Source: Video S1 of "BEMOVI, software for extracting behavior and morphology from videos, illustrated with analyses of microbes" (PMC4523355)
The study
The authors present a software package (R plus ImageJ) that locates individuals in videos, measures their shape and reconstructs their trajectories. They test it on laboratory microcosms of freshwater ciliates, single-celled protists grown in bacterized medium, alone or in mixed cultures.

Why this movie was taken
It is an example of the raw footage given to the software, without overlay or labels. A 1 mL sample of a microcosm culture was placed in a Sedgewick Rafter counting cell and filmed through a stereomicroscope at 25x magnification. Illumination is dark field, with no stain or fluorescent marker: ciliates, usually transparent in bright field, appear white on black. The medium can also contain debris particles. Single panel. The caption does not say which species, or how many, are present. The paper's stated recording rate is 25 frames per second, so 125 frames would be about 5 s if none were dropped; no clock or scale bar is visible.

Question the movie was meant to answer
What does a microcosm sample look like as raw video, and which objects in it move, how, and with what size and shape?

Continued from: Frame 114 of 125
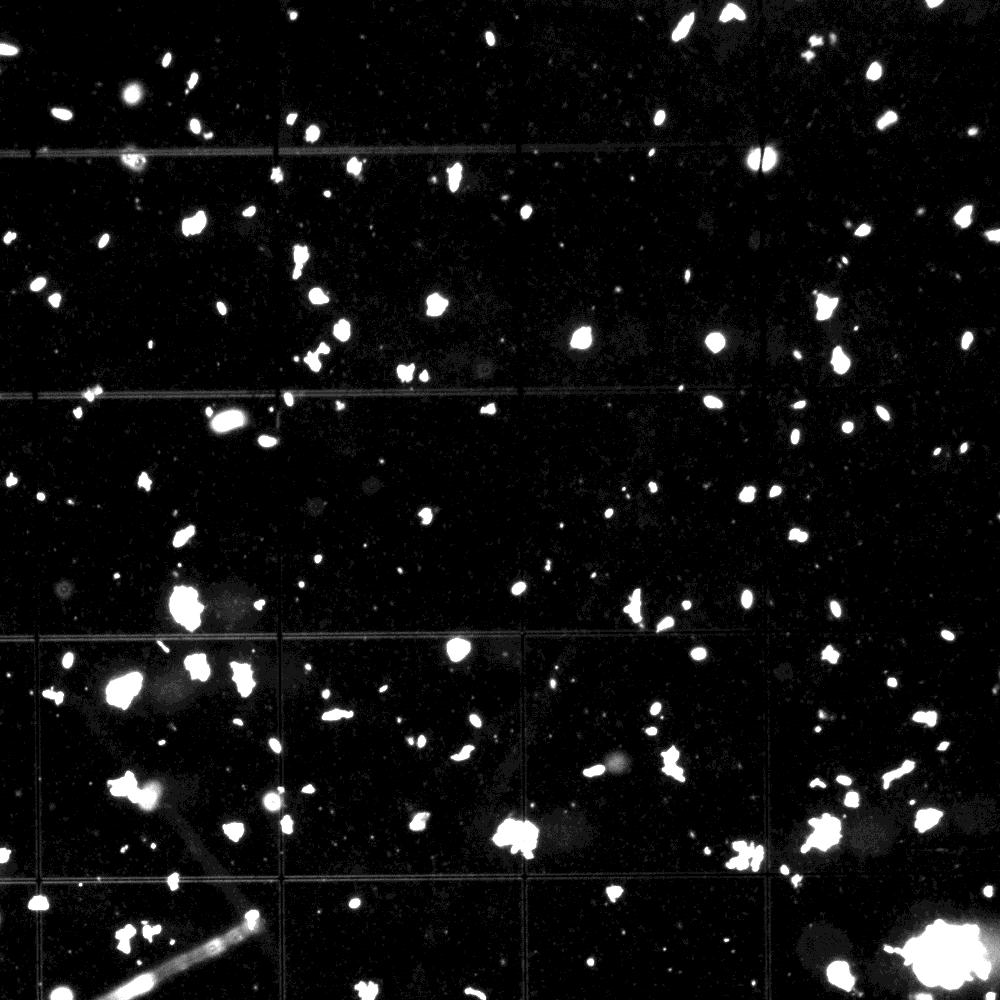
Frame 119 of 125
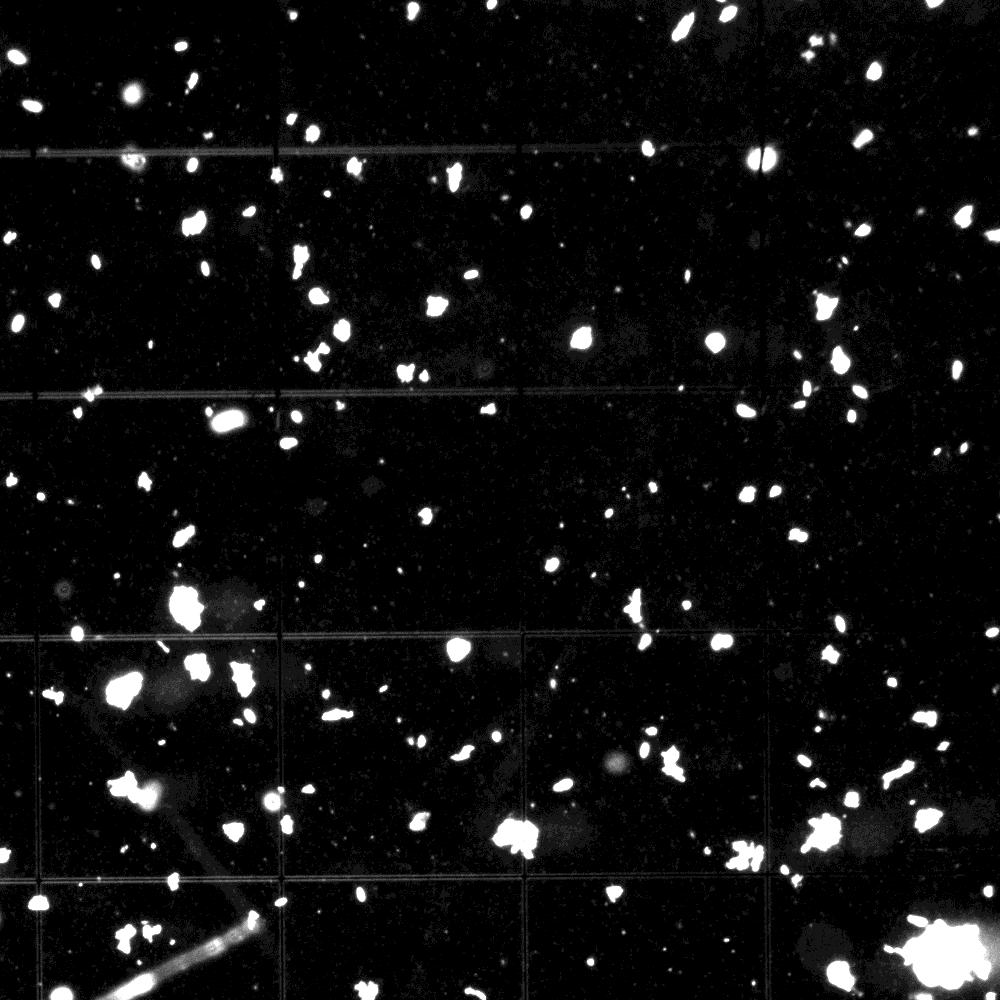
The ciliates keep swimming forward through brief overlaps, but one encounter is unfinished. Right of centre, two cells converge at roughly 1.1 and 0.6 mm/s if the grid is 1 mm and the rate 25 frames per second. Their joined outline changes from upright to sideways, so they keep shifting past each other or turn together; crossing at different depths and contact are both still possible.

Two other ciliates each cross a small particle and emerge on nearly the same line at about 0.9–1 mm/s, leaving it in place, so neither seems to feed. In the upper half, a projection on a compact clump proves to be a cell that swims off at about 0.9 mm/s.

The rounded, slow ciliate toward the right lengthens along its path but still makes only about 0.25 mm/s. If tilt through depth alone had slowed it, its visible progress should have recovered more, so weak ciliary thrust now looks likelier as a contributor.

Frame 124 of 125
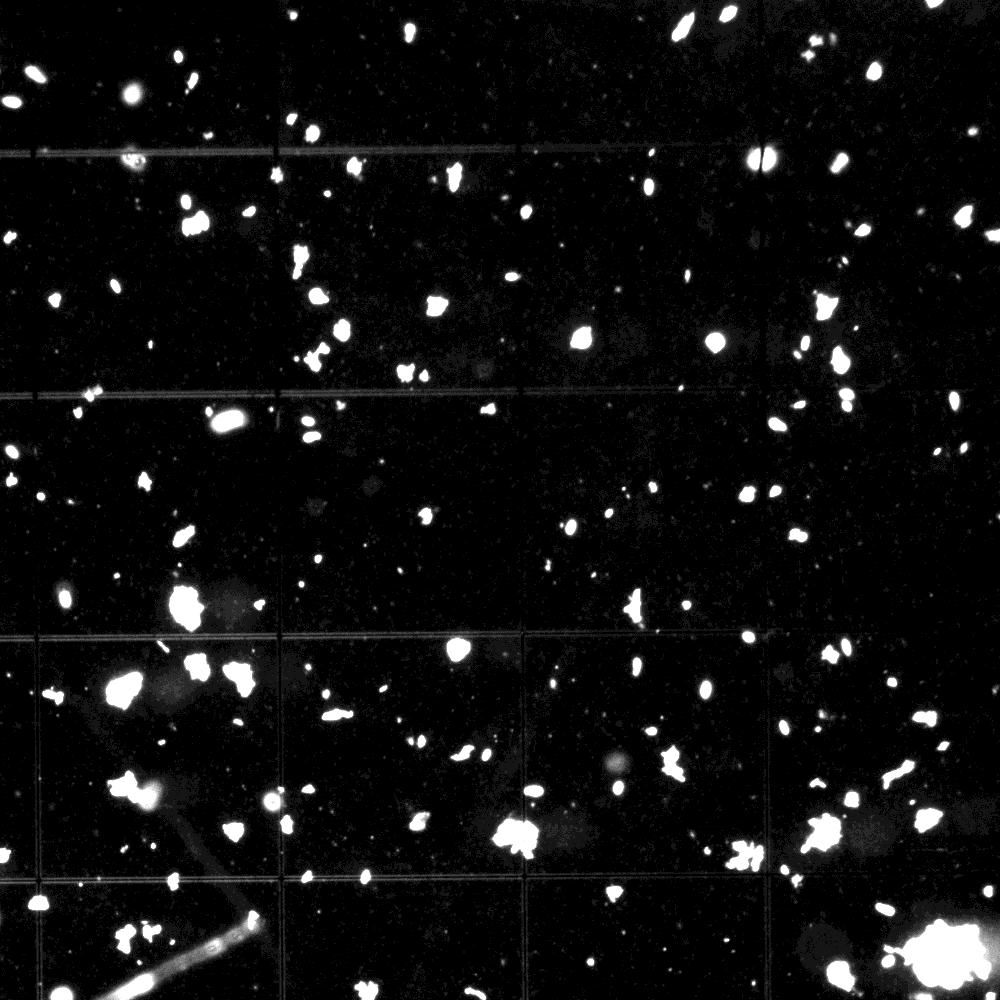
The ciliates keep thrusting forward to the end, and the unfinished encounter resolves. Right of centre, the joined pair separates into a larger cell at about 1 mm/s and a smaller one at 0.4–0.5 mm/s, if the grid is 1 mm and the rate 25 frames per second. Both nearly keep their earlier speeds, so crossing at different depths fits better than a collision with reversal.

A projection on the largest clump proves to be a cell swimming off at about 0.7 mm/s. In the upper left, two ciliates meanwhile converge on one clump from opposite sides. Such clumps probably hold bacteria that could attract grazers, but with so many cells crossing, chance meetings suffice and no feeding is visible.

Toward the right, two slow cells draw together at 0.2–0.3 mm/s until their outlines meet, an encounter left open.

Over these few seconds the sample shows independent, mostly continuous swimming on weaving paths, broken in a few cells by a short retreat, a pivot and a new heading. Encounters between cells seldom seem to cause these turns, and no feeding or lasting pairing appears.

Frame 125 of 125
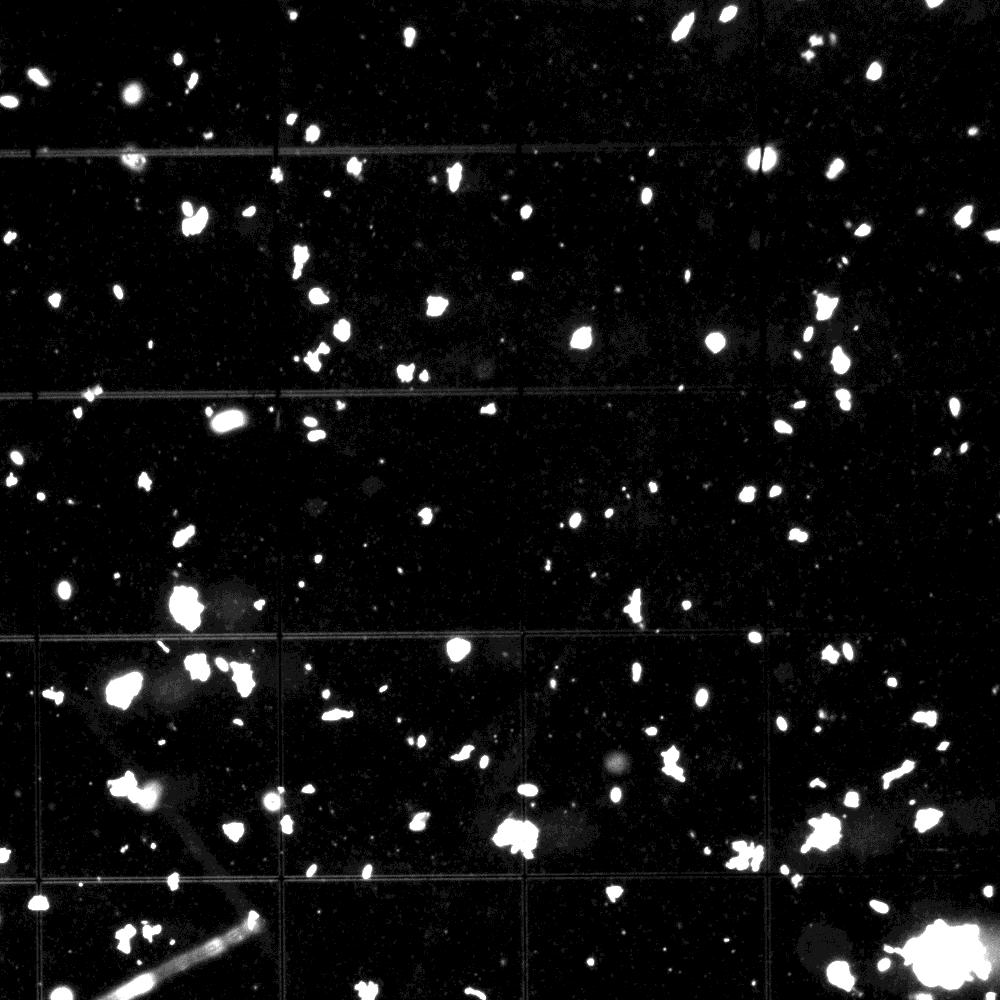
In this last 0.04 s the ciliates simply keep swimming. In Paramecium, cilia beat at about 10–20 Hz (PMC8208649), so this interval covers less than one beat, too short to judge steering or a change of behaviour. Most movers advance less than half a body length on their earlier headings, roughly 0.4–1 mm/s if the grid is 1 mm and the rate 25 frames per second, while neighbouring clumps stay put.

Toward the right, the two slow cells still share one outline. They may touch or overlap at different depths, and the movie ends before separation or lasting attachment can be tested. In the upper left, a ciliate reaches the edge of the clump it was approaching, and feeding there also remains untested.

Among the clumps in the left half, a cell at one edge separates and swims off at about 1 mm/s. Some irregular outlines therefore still hide swimmers, so counting separate bodies in one frame would miscount the ciliates.

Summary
Ciliates move through this microcosm by beating cilia against a viscous medium, so travel needs continuous thrust. From other work, the same swimming brings grazers to bacteria, and calcium entry can reverse the beat (in Paramecium, PMC8208649). By 0.64 s, many cells are swimming on independent headings among bodies that stay put, which rules out bulk flow. They usually make about 0.3–0.9 mm/s, with a median near 0.65 mm/s and a fastest cell at 1.3 mm/s (all speeds assume a 1 mm grid and 25 frames per second). Most paths weave: 34 of 40 cells followed for at least 1.8 s bend alternately, the fastest small cells at 2–3 cycles per second and most others at 1–2, as helices seen in projection would. Cells repeatedly overlap each other and particles, then continue on their courses, probably at different depths. Forward runs are broken in at least six cells by a stop, a retreat of up to about one body length, a pivot and a new heading, most plainly near 1.0, 2.9 and 3.4 s. No feeding or lasting pairing appears, and two encounters remain open at the end.

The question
The movie answers this largely. Raw footage shows about 30–36 separate moving outlines per frame among roughly 100 stationary compact bodies and clumps, plus a fibre. Frames 1 and 17 separate movers from bodies that stay put, and frames 53, 84, 109 and 125 confirm the distinction. The movers are smooth ovals that swim mostly along their long axis and fall into two overlapping size groups: smaller cells about 60–75 µm long, about one and a half times longer than wide, and larger ones about 75–100 µm long, nearly twice as long as wide. Saturated light makes lengths uncertain by about 5 µm. The authors' companion overlay of this same footage assigns the tracks to two ciliate species, which match these groups; their typical speeds are similar. Shape alone fails: some smooth ovals never move, while irregular outlines hide swimmers (frames 84, 114, 124 and 125). Merged outlines and tilt through depth also alter apparent size. The species' names, absolute scale and whether stationary ovals are alive remain unresolved.

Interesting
1. Backing turns (frames 5–17, 25–29, 57–58, 72–75, 85–88 and 94–97). A cell slips backward for about 0.1–0.2 s, swings its axis and leaves on a new heading. This matches the avoiding reaction of Paramecium, where spontaneous backing lasts about 0.16 s (PMC9946239). I am confident that some cells move tail first, because their outlines stay elongated; that cilia reversed is inferred. Several turns have no visible obstacle. High-speed imaging of cilia, with calcium lowered or its channels blocked, would test the cause.

2. Encounters without visible avoidance (frames 37, 67, 97 and 109). Cells may tolerate a neighbour's flow, or simply pass at different depths. I am fairly confident that these pairs do not reverse, but contact is unproven. A chamber little deeper than one cell would force real collisions, and turning rates could be compared with those of isolated cells.

3. Turning back beside large bodies (the large round body, frames 89–109, and a compact oval, frames 101–114). This could be surface contact, inspection of food or a turn at another depth. Confidence is low: there are few cases, and outlines are lost in overlap. Residence times around bacterial flocs and inert beads, with fluorescent bacteria to reveal ingestion, would test it.

